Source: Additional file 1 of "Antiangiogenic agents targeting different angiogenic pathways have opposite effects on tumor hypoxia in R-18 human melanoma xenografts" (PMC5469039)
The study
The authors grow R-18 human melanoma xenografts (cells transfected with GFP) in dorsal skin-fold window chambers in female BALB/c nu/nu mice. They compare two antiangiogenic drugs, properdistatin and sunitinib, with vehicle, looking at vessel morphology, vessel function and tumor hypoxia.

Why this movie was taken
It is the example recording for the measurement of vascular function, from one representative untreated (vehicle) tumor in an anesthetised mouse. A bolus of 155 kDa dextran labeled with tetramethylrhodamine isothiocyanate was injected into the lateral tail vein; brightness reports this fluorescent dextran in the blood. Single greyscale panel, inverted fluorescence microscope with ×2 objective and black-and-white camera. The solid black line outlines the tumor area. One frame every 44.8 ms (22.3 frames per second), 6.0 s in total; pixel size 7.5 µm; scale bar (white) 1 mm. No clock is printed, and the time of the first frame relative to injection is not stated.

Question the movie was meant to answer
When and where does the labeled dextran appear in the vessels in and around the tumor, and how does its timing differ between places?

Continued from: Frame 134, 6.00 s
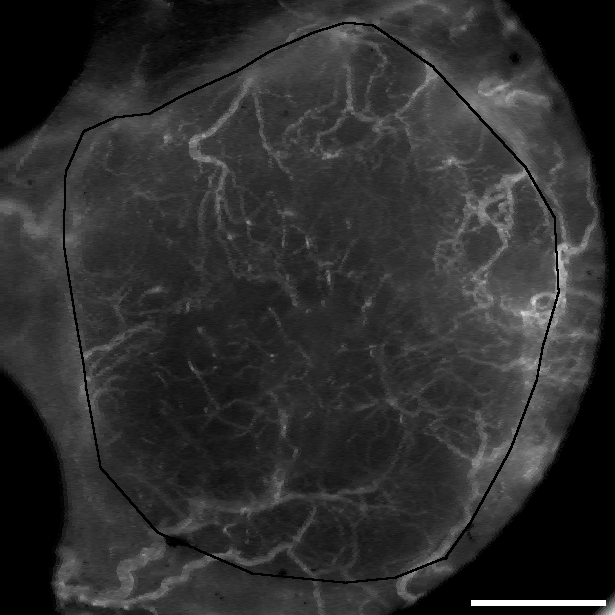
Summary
This melanoma draws blood from several host arteries, distributes it through a winding capillary mesh and drains it through separate veins. The dextran reports plasma arrival. The recording opens dark; a blurred feeding artery at the border and the marginal arterioles start to light up about 0.1–0.3 s before 0.00 s. By 0.4–0.6 s dextran filled their branches and central trees whose feeders are not visible. From about 0.6 to 1.3 s fine vessels joined into a mesh while arterial signal still climbed. The first collecting vein emerged at about 1.1 s and was continuous by 1.3 s, followed by lateral veins from 1.8–2.0 s and a broad vein near the inner marginal arteriole at 2.4–2.8 s. Arterial signal peaked at 1.2–1.8 s and was fading by 2.4 s, then capillaries, the first vein by 3.8 s and lateral veins by 4.35 s. From about 3 s, label ran outward from the lateral margin into a host vessel at about 0.5 mm/s. Washout was still continuing at 6.00 s, without a second arterial rise. Path length and resistance probably set these schedules. Central haze fell by about three quarters from its peak, so leakage probably contributed little to it.

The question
The movie answers this clearly for order, and well for relative delay. The usual measure with this method is how long after the main supplying artery each place peaks (PMC3489843). Taking the border artery, which peaks at about 1.2–1.3 s, as reference, the peak is delayed by roughly 0.5 s in the forked trunk and inner arteriole, 0.6–1.0 s in the center, 0.9–1.3 s in the first vein, 1.6–1.9 s in the lateral veins, 1.8–2.2 s in the broad winding vein and nearly 3 s in the looped vessel at the lateral margin. The first vein's signal rises 1.0–1.3 s after the adjoining arteries. The center was therefore not simply last; lateral tissue and its outlets lagged. Haze from overlapping vessels blends some of these delays, depth hides feeders, and the injection time is unknown. The times given run about 8% long if frames are exactly 44.8 ms apart.

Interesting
1. The blurred band outside the upper margin appears from darkness with the first arterioles and peaks before them, at about 1.2–1.3 s. It is probably an out-of-focus feeding artery. Confidence is fairly high that it carries dextran early, moderate that it feeds this tumor; refocus deeper to trace its branches.

2. One interior patch fills late: thin vessels creep across its upper part, then its middle and one side, between about 0.8 and 2.4 s. A pocket about 0.3 mm across never shows a vessel. It could be poorly perfused and hypoxic, although deep or very fine vessels could be missed. In small R-18 tumors, hypoxia went with inadequate vessel function rather than low vessel density (PMC5706333), so the slow patch around the pocket may matter as much. Confidence is low to moderate; compare pimonidazole and CD31 staining in registered sections.

3. A host vessel beyond the lateral margin fills in order away from the tumor, from beside the marginal loop out to the rim, while tumor veins fade. It is probably a venule receiving tumor outflow, though host blood may join it. Confidence is moderate; photoactivate a plasma tracer inside the tumor, or track labeled red cells. A second late vessel farther up the rim has no visible link.

